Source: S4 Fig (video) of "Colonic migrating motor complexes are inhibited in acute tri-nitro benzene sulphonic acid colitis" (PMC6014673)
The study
The authors compare healthy male C57/Bl6 mice with mice given a TNBS enema two days earlier. They examine gut barrier permeability, innate immune cells and colonic motor activity, and set up two-photon intravital imaging of the colon.

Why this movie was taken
Some mice received Rhodamine 6G instead of the CD11b antibody used in the other videos. The colon of a living, anaesthetised mouse was exposed and filmed through a 20x objective; atropine was given to reduce gut contractions. Green: 150 kDa FITC-dextran, injected intravenously to label blood vessels. Red (presumed from the frames): Rhodamine 6G, described as a non-specific nuclear label; the caption says it labels enteric neurons and immune cells. Whether this mouse was healthy or TNBS-treated is not stated. Single panel, 151 frames. Methods give one image per 500 ms for 3 min, but this file's timing is not confirmed. Printed scale bar 20 µm.

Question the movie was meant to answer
How are Rhodamine 6G-labelled enteric neurons and immune cells arranged relative to blood vessels in the living colon wall?

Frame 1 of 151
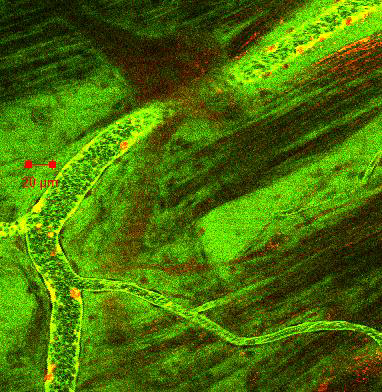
The colon wall moves its contents with layers of smooth muscle, coordinated by enteric ganglia lying between those layers and fed by vessels that also deliver immune cells. The experiment asks how Rhodamine 6G-labelled neurons and leukocytes sit relative to these vessels in a living mouse, with atropine damping the muscle's cholinergic drive.

Plasma carrying FITC-dextran fills a branching vessel roughly 25 µm wide, probably a venule, and red cells exclude the tracer, leaving its lumen densely speckled with dark gaps. A thinner branch, near capillary calibre, leaves it and runs on through the tissue. The broad vessel segment in the upper corner may be the same vessel dipping out of focus between the two.

Rhodamine 6G marks rounded bodies of about 7–9 µm, several against the vessel wall, as expected of leukocytes; whether they are adherent, rolling or just outside the endothelium needs later frames. Parallel dark bands are probably smooth muscle bundles. Rhodamine-positive streaks and hazy patches among them could be nerve strands or ganglia, but no neuronal cell body is clear.

Dextran-channel signal also fills broad areas between bundles. This may be leaked tracer, but autofluorescence or out-of-focus light could contribute, so it does not establish inflammation.

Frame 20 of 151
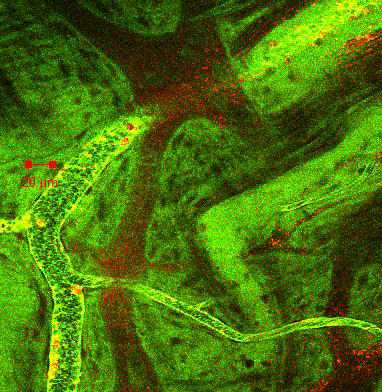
The colon wall is shifting through the focal plane, probably with breathing or residual muscle movement. The upper vessel segment joins the lower one and parts from it again, so they are probably one vessel. By the current frame much of the striped muscle has given way to an adjacent level, where Rhodamine-positive bands meet at a broad node and enclose rounded islands. This geometry suggests a myenteric ganglion with connecting nerve strands, strengthening the earlier tentative reading, though individual neurons remain unresolved. The bands show little dextran signal while the islands are brighter; enteric ganglia are known to be compact and avascular, but depth could contribute.

Two Rhodamine-marked leukocytes, one at the side-branch junction and one further along the wall, hold position throughout, consistent with firm adhesion. Another seems to travel about 45 µm along the lumen and slow beside the latter, consistent with rolling, although sampling gaps leave its identity uncertain. This behaviour supports a venule, but some adhesion alone does not establish colitis.

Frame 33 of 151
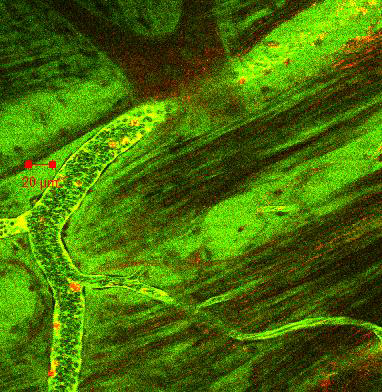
The endothelium is holding some leukocytes, arresting a new one and letting others pass. The Rhodamine-marked cell at the thin side-branch junction stays put throughout, and one near the opposite branch mouth keeps its place until the focal plane moves, strengthening the case for firm adhesion. Low in the vessel, a newcomer creeps along the outer wall by about 8 then 3 µm per image, stops by frame 22 and holds its place afterwards, as expected when rolling gives way to arrest. Other marked cells appear successively farther up the vessel, beyond that branch, by tens of micrometres, which fits rolling in the same direction. A brief red-cell-poor patch beside the branch mouth suggests dextran-rich plasma entering there; converging flow would support a venule.

The ganglion-like network stays largely in view, with a brief partial shift, until the wall moves again late in the interval. Striped muscle then replaces the lower strands, while the upper node remains. This supports a plexus lying directly against muscle. The thin branch now looks interrupted, probably because its middle left the focal plane rather than closed. Atropine blocks muscarinic drive, so breathing or non-cholinergic activity could still move the wall.

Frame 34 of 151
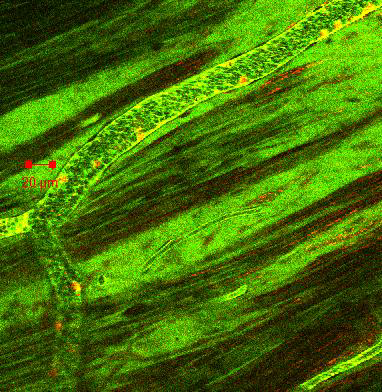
The colon wall has moved in depth between these two consecutive frames, too fast for tissue remodelling. The ganglion-like node has gone, and a continuous, red-cell-packed vessel now crosses where it lay. This confirms that the upper and lower segments are one vessel and places it at a different depth from the node, over or under the plexus; which side is unclear. Nearness in a single optical plane therefore overstates how closely neurons and blood meet.

The motion is mostly axial: three Rhodamine-marked leukocytes in the lower vessel keep nearly the same lateral positions, including the one at the thin side-branch junction, while the vessel around them fades out of focus. Another on the upper vessel's wall also holds its place. One interval shows only that they did not visibly move, though the junction cell's longer record still favours adhesion.

The side branch has mostly left the plane, so its disappearance is no evidence of closure. Muscle stripes now span the field without obvious shortening, so breathing or contraction elsewhere could have moved the wall.

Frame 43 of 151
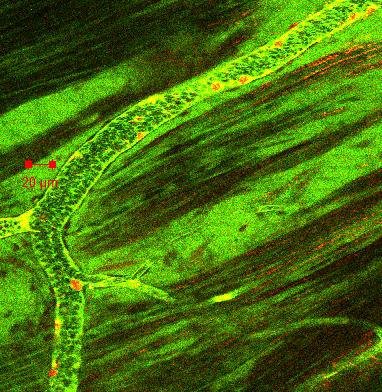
The endothelium keeps its hold on several leukocytes while the colon wall twice brings the lower vessel into focus, loses it between, and brings it back. That repeated depth shift, with no obvious muscle shortening, fits breathing or contraction elsewhere. The side branch reappears each time still filled with dextran plasma, which argues against closure. Between returns, a small dextran-rimmed ring lies along its path, probably the branch cut across as it dips in depth.

The Rhodamine-marked cell at the side-branch junction and two on the lower vessel wall keep their places, as do two on the upper vessel, strengthening the case for firm adhesion. Beside one of these, a newcomer appears early and then stays, suggesting that a rolling or flowing cell was arrested, at least briefly. Another cell appears below the junction and is gone by the next image, so it probably passed or left focus.

Dextran-rich plasma at the opposite branch mouth recurs, so it probably reflects a repeating pattern of local flow at the junction. The ganglion-like node does not return.

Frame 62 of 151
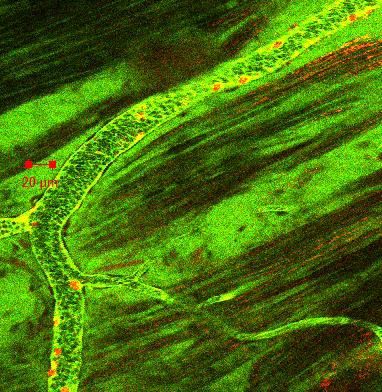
Leukocyte traffic along this endothelium continues in two modes. The Rhodamine-marked cell at the side-branch junction has held its place since the start, about 30 s if the planned frame rate applies, which meets the usual intravital criterion for firm adhesion. The upper-wall pair also stays, so the earlier newcomer has probably arrested. Other cells turn up briefly around the junction: one on the lower wall is followed by one some 35 µm farther up, just beneath the junction cell, consistent with rolling if they are the same cell.

The side branch is a forking capillary. As the wall shifts in depth, one arm runs alongside the muscle bundles and another joins the distant curved vessel, so the breaks in it are focal, and plasma still fills it. Such capillaries probably supply the muscle.

The main vessel briefly dips out of focus mid-course, and a hazy Rhodamine-positive patch emerges beside the gap, perhaps the edge of the ganglion-like node; no neurons are resolved.

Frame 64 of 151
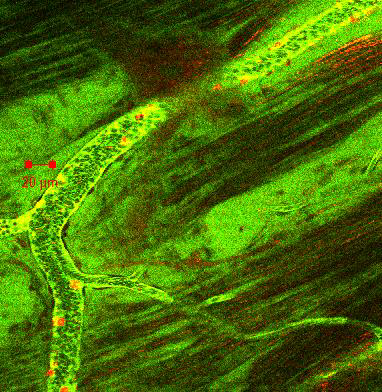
The endothelium is probably slowing a passing leukocyte. In the lower vessel, one Rhodamine-marked cell seems to move about 19 µm along the wall toward the side-branch junction, then only about 6 µm, ending beside another wall-associated cell. That fits rolling with deceleration, though too briefly to show arrest. The junction cell and the upper pair remain adherent, and a mid-vessel cell holds its place despite the focal shift.

Dextran-rich plasma from the opposite branch mouth now streaks along the adjoining wall in the leukocytes' direction of travel, as expected if a tributary joins the stream. This strengthens the venule interpretation.

The capillary becomes continuous through its fork before breaking again, confirming that its gaps are focal. The venule then leaves focus mid-course at full width, arguing against constriction, and the Rhodamine-positive haze beside it broadens toward the gap. The venule may arch past a ganglion at a neighbouring depth, but no neurons are resolved.

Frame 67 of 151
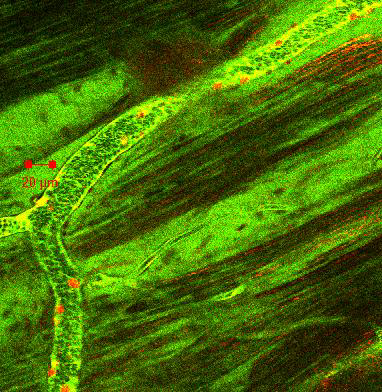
The endothelium has now slowed the passing leukocyte almost to a stop. In the lower vessel, the Rhodamine-marked cell clears the wall-associated cell beside it and moves about 8 µm toward the side-branch junction, then only about 2 µm and 1 µm. The last steps are close to the limit set by tissue motion. This extends the earlier deceleration and fits slow rolling giving way to arrest; in other venules, selectin bonds slow leukocytes before integrins hold them, but neither is visible here. The junction cell and upper pair stay put, showing that the approach is not simply whole-wall drift.

The colon wall shifts more gradually in depth this time. Muscle bundles replace the Rhodamine-positive haze inside the venule's bend, while its mid-course gap nearly closes, again fitting a venule that changes depth near the plexus. The capillary's first stretch fades as its arm alongside the muscle lengthens into view, so a different part of the fork is in focus; this is not vessel growth or closure.

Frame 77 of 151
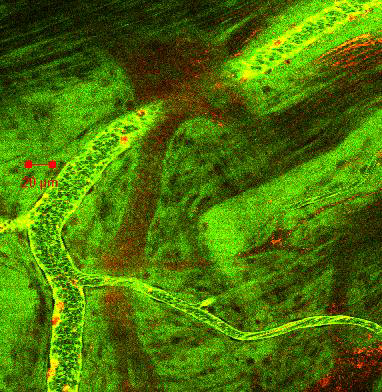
The colon wall has dropped back to the level of the plexus. For most of the interval it only drifted slightly, with the venule's mid-course gap nearly closing and then reopening; between the last two images it shifted abruptly, too fast for remodelling. The Rhodamine-positive node now fills the gap, with venule on either side, which strengthens the view that the vessel arches past a ganglion. A strand descends from the node, and the capillary, now continuous, crosses it. Blood therefore passes close to the strand, though which lies on top is unclear. Node and strands again show little dextran signal, consistent with avascular ganglia.

The slowed leukocyte has kept its place on the lower wall, so arrest now seems secure. Mid-vessel cells also hold. The junction cell, bright until frame 75, fades over the last two images while the branch mouth and wall beside it are sharp, so it may be losing its hold; a change of depth could still contribute.

A small, irregular Rhodamine-marked body appears among the tissue islands. It could be a resident macrophage or another interstitial cell, but its identity is unproven, and individual neurons remain unresolved.

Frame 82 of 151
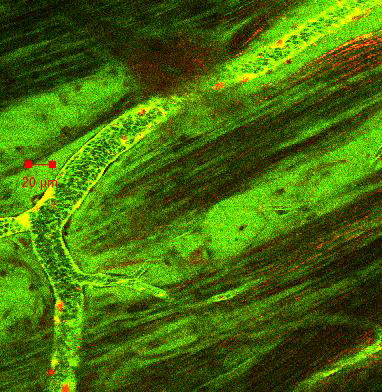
The endothelium has let go of the leukocyte at the side-branch junction. From frame 78 its site is empty although the branch mouth is sharp, and a Rhodamine-marked cell appears about 33 µm downstream in the bend, then one about 40 µm farther on. These are probably the released cell rolling fast or carried near the wall, though identity is inferred. Its hold lasted about 75 images, so long adhesion here is reversible. The upper pair and the lower-wall leukocytes keep their places.

The colon wall is rocking between plexus and muscle: the plane slides toward muscle, returns to the ganglion-like node and strand, then slides back until muscle bundles replace the strand and only part of the node remains. Reversal within a few images, without obvious shortening of the bundles, fits breathing.

The capillary's layering now shows. Its long distal stretch fades as the plexus leaves focus, while the short arm of its fork comes into view among the bundles, so it probably runs near plexus level and has an arm within the muscle.

The irregular Rhodamine-marked body disappears and returns at the same place and shape before fading again, so it is stationary. A resident macrophage is possible, but glial or interstitial cells are not excluded.

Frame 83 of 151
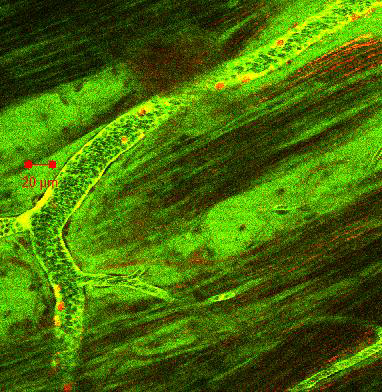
The colon wall continues its shallow slide toward the muscle in this single interval. The ganglion-like node is a little fainter, while the distant curved vessel sharpens into a dextran-filled tube with red-cell gaps. The capillary fork is outlined more clearly and both arms still contain plasma, so its perfusion looks unchanged. The muscle bundles neither shorten nor shift noticeably, again pointing to passive movement in depth.

The venule's endothelium keeps hold of the two neighbouring cells on the lower wall, the mid-vessel pair and the upper cells. A third Rhodamine-marked body now appears against the wall about 15 µm beyond the lower pair, in the leukocytes' direction of travel. It could be a cell just arriving, but it overlaps strongly with dextran and one image cannot separate arrival from a cell entering focus. A marked cell farther down fades as that stretch of venule blurs, so its loss is probably defocus rather than detachment.

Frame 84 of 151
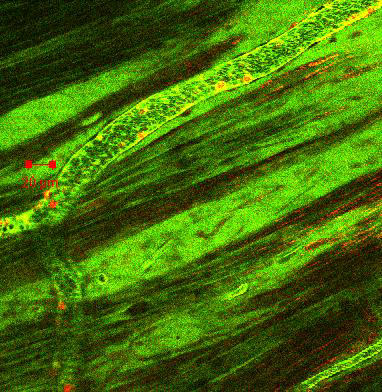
The colon wall has jumped in depth within one interval, ending the shallow slide and showing how the venule threads past the plexus. Its middle stretch is now one unbroken, red-cell-packed tube at full width, crossing where the ganglion-like node lay, while the lower stretch and side-branch junction drop out of focus. The lower venule therefore lies nearer plexus level, and the middle arches to the level of the muscle bundles. Those bundles show no obvious shortening, so passive movement remains likeliest.

The capillary fork has vanished, but a dextran-rimmed ring sits near its origin, probably the branch or one arm cut across, so its loss is not closure.

The upper pair keeps its position, as does one lower-wall leukocyte, supporting adhesion. That cell's two neighbours have faded with the venule, so I cannot tell whether last frame's possible newcomer stayed. Two Rhodamine-marked cells now appear at the opposite branch mouth; they may have arrived by flow or simply entered focus.

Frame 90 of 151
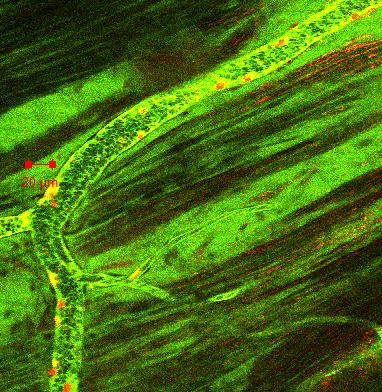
The colon wall moves back toward the plexus, first rocking slightly, then sliding over the last few frames until the lower venule and side-branch junction are sharp and Rhodamine-positive haze returns beside the venule's middle stretch. The dextran-rimmed ring persists until the capillary reappears through the same spot, still plasma-filled, confirming that the ring was this branch cut across.

The endothelium again holds some leukocytes while others pass. The upper pair and the lower-wall cell stay put, and one cell at the opposite branch mouth keeps its place throughout, so it is probably adherent. The body that had appeared just beyond the lower pair is still on the wall, having crept only about 10 µm since frame 83, so it had lodged there rather than flashed past. Another Rhodamine-marked cell seems to travel past the upper pair, about 38 then 29 µm between successive frames, matching the earlier direction. Such steps suggest fast rolling or near-wall flow.

An elongated Rhodamine-marked body now sits at the capillary fork, possibly a leukocyte squeezed by the narrow lumen, though an endothelial nucleus or perivascular cell would look similar. A comparable body appeared farther out along that arm earlier, but whether it moved inward is uncertain.

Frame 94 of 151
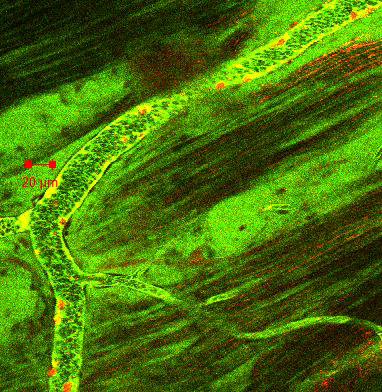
The venule's endothelium is rolling a fresh leukocyte. A Rhodamine-marked cell appears on the inner wall of the bend, above the side-branch junction, then advances about 11 µm in each of the next two intervals, in the established direction, near 20 µm/s if the planned frame rate applies. This is slow enough for rolling on adhesive bonds, probably selectins, which are not labelled here. Just before this, the body that had lodged beyond the lower pair leaves its place, and a marked cell lies about 36 µm farther along the same outer wall, so it was probably swept off. The upper pair and lower-wall leukocytes stay put.

The elongated body at the capillary fork is gone by the next image, while the fork remains in focus. This favours a leukocyte in transit over the endothelial nucleus or perivascular cell I considered.

The colon wall then drifts toward the plexus: the capillary's long arm breaks up, and a rounded island with small dextran-excluding spots, possibly cells, emerges. The distant vessel sharpens, and an irregular Rhodamine-marked body near the fork becomes visible, perhaps the stationary one seen earlier.

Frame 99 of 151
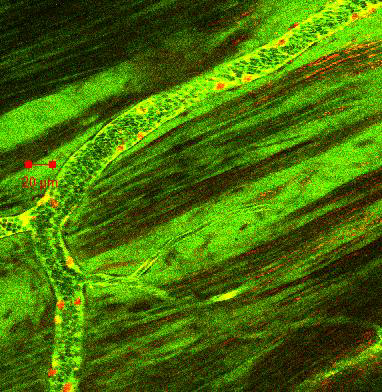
The venule's endothelium is now rolling at least two leukocytes at once. The Rhodamine 6G-marked cell on the inner wall of the bend can be followed in every image, advancing about 12, 20, 17, 15 and 13 µm per interval. If the planned frame rate applies, that is roughly 30 µm/s, within the 28–61 µm/s measured in unstimulated mouse mesenteric veins with and without fluoxetine (PMC3919751). Variable steps are expected if adhesive bonds form and break unevenly, though the bonds are not seen. A second cell climbs the wall opposite the adherent cells in the lower venule by about 12–15 µm per interval, nearing the side-branch junction, and a third appears on the inner wall just beyond that junction in the last image. The upper pair and the adherent cells stay put, so this is not wall drift.

After rocking briefly, the colon wall slides toward the muscle: the ganglion-like node fades, the venule's middle closes up and the capillary's short arm lengthens into view among the bundles. A leukocyte reappears at the opposite branch mouth, probably the adherent cell noted there earlier.

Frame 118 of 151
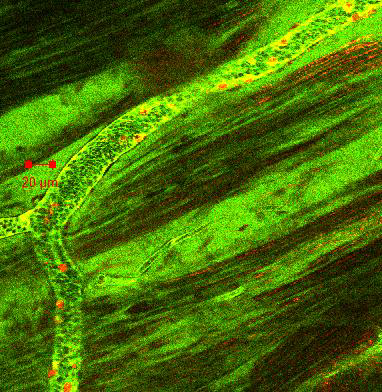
The venule's endothelium is feeding a loose procession of rolling leukocytes past a set of firmly held ones. Rhodamine-marked cells enter from the lower venule, pass the side-branch junction and run along the inner wall of the bend, mostly advancing about 11–25 µm per frame, with several rollers in view at once. One is slower: it creeps along the inner wall of the bend at about 8 µm per frame for some 15 frames without stopping. The spread of speeds suggests that cells differ in how firmly they bind, which rolling alone cannot explain. The lower-wall cells, the upper pair and the cell at the opposite branch mouth hold position, supporting adhesion.

The colon wall moves briefly and repeatedly. Bands of venule blur while stretches on either side stay sharp, probably because the tissue moved during a single scan, as breathing could cause; a gap seen in only one frame therefore need not mean that the venule changes depth there. The side branch is again cut to a dextran-rimmed ring, then partly returns, so plasma still fills it. Rhodamine-positive, ganglion-like haze re-emerges beside the venule's middle.

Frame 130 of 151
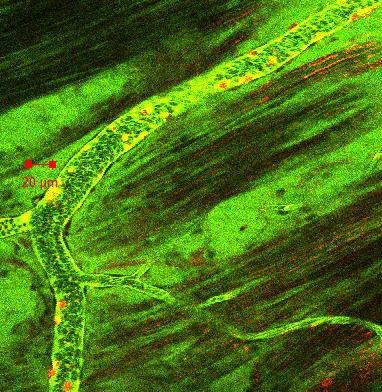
Material is building up on the venule's outer wall where the opposite branch joins. Rhodamine-marked cells pass this mouth early on; from about frame 122 an irregular mass bright for both Rhodamine and dextran grows beside the round leukocyte held there, reaching roughly 15 µm across by frame 129 and shifting little, while rollers earlier covered 11–25 µm in one frame. It is speckled at first, as expected of packed cells, then smoother. Leukocytes, a platelet-rich aggregate and a pocket of trapped plasma are all possible, and no separate round cells can be counted in it. Merging streams probably create slower flow here that favours capture. The lower-wall cells and upper group also hold. No cell visibly crosses the wall, so this shows retention, not emigration.

The colon wall dips toward muscle, cutting the side branch to the same dextran-rimmed ring, then returns until the branch is sharp through its fork and nearly traceable to the distant curved vessel, supporting one perfused capillary path. With the side-branch junction in focus, the site of the earlier junction cell is still empty.

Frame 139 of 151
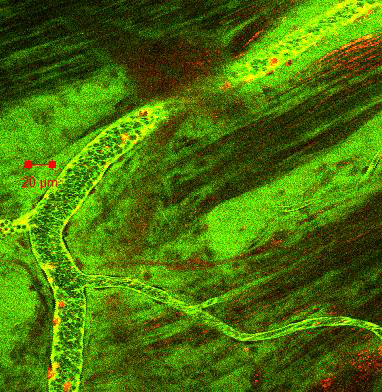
The mass at the opposite branch mouth is shed from the venule wall. It still sits there in frame 134 and is gone in frame 135, while the wall stays sharp and the single round leukocyte beside it remains visible at first, so this is loss rather than a change of focus. A bright clump of similar appearance lies farther along the bend in frame 135 and may be the mass in transit. Such abrupt shedding fits a weakly attached aggregate or trapped plasma pushed off by flow better than round cells letting go one by one, but neither flow nor platelets are marked. By contrast, two Rhodamine-marked cells in the bend and those in the lower venule hold position throughout, favouring firm adhesion.

The colon wall slides toward the plexus, eases back, then returns. The ganglion-like node fills the venule's mid-course gap across several frames, so this gap reflects depth rather than scan timing. A Rhodamine-positive strand re-emerges below, and the capillary is continuous through its fork to the distant vessel, confirming one plasma-filled path.

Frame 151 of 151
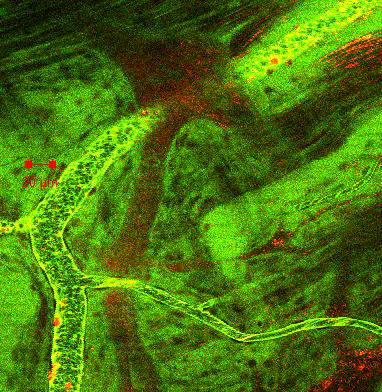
The colon wall settles at plexus level, after easing back toward muscle at frame 143 and partly at 147, and gives the clearest answer to where nerve and blood meet. The ganglion-like node broadens between the venule's two stretches and sends a Rhodamine-positive strand down past the side-branch junction. The capillary stays continuous and plasma-filled where it crosses, while the strand is interrupted there, so the two probably lie within a few micrometres in depth. In fixed mouse colon, capillaries likewise pass through spaces in the plexus without entering the ganglia (PMC10272736). Neuronal cell bodies are not clearly resolved.

The irregular interstitial body returns in its old place with thin, branching processes. That suits a resident macrophage but also an interstitial cell of Cajal or a glial cell.

The upper-wall cell and the lower-venule leukocytes hold. Of the two bend cells I called firmly adherent, one shifts about 5 µm by frame 149, another 13 µm by frame 150, ending beside the upper cell, and is gone in frame 151 while its neighbour stays, so it released and rolled on. On the outer wall of the bend, a Rhodamine-marked body lodges from about frame 141, lengthens to roughly 17 µm and is lost by the end; a leukocyte or an aggregate would both fit. None visibly emigrates.

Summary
A venule draining the colon muscle runs beside what is probably a myenteric ganglion, while its endothelium captures and releases Rhodamine 6G-marked leukocytes. Times assume the planned 0.5 s per frame, giving about 75 s; if the 151 frames instead span the planned 3 min, times are about 2.4 times longer and speeds lower. One lower-wall leukocyte stays at the same site from frame 1 to 151. Others arrive and stay at about frames 22, 36 and 64–67. The side-branch junction cell holds from frame 1 to about 76 (38 s) and has gone by frame 78, and a bend cell releases at frames 147–151, so adhesion is long but reversible. Rollers are frequent from frame 92 to about 123, mostly moving 20–50 µm/s, with one slower at about 16 µm/s. An irregular mass grows at the opposite branch mouth from about frame 122 and is shed between frames 134 and 135. No cell visibly crosses the wall.

The colon wall repeatedly shifts between muscle and plexus levels without obvious bundle shortening, probably through breathing or movement elsewhere, since atropine spares both breathing and non-cholinergic activity; no regular rhythm can be resolved at this frame rate. Vessel gaps mostly reflect these shifts; the dextran-filled capillary reappears each time.

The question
Partly answered. Leukocytes lie mainly along the venule's endothelium, singly or in small groups, with others rolling past (frames 53–62, 92–123). The ganglion-like node lies beside the venule, which arches past it at a neighbouring depth (frames 34, 77, 84 and 151). A Rhodamine-positive strand descends from the node, and the capillary crosses it, probably within micrometres in depth (frames 77 and 151). Node and strand show little dextran signal and no internal vessel, matching fixed mouse colon, where capillaries do not enter enteric ganglia (PMC10272736). Individual enteric neurons are never clearly resolved, Rhodamine 6G does not prove cell identity, and depth order remains uncertain. Adhesion cannot reveal whether this mouse had colitis.

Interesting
1. Bright masses build up on the outer wall where a tributary-like branch joins, then vanish within one frame (frames 134–135), while a round leukocyte beside the mass remains at first. Shedding is fairly secure; whether the mass is leukocytes, a platelet-rich aggregate or trapped plasma is not. Add a platelet antibody and flow tracers, with low-laser controls, since surgery or illumination could itself activate endothelium and platelets.

2. Surrounding islands are bright in the dextran channel, whereas the node and strand stay dark. Leaked tracer may be kept out of the ganglion, but autofluorescence, spectral overlap with Rhodamine and depth are alternatives. Tissue is much darker relative to vessels in the study's CD11b movies, healthy and TNBS alike, so dye or gain may matter more than disease. Confidence is low. Image before and after each injection in healthy and TNBS mice, with a neuronal reporter and depth stacks.

3. A stationary, branched Rhodamine-marked body recurs near the plexus (frames 77, 82 and 151). It could be a resident macrophage monitoring nerve or muscle, an interstitial cell of Cajal, or a glial cell. Its persistence is fairly secure, its identity unknown. Use CX3CR1 reporter mice, then stain the same site for Kit and glial markers.

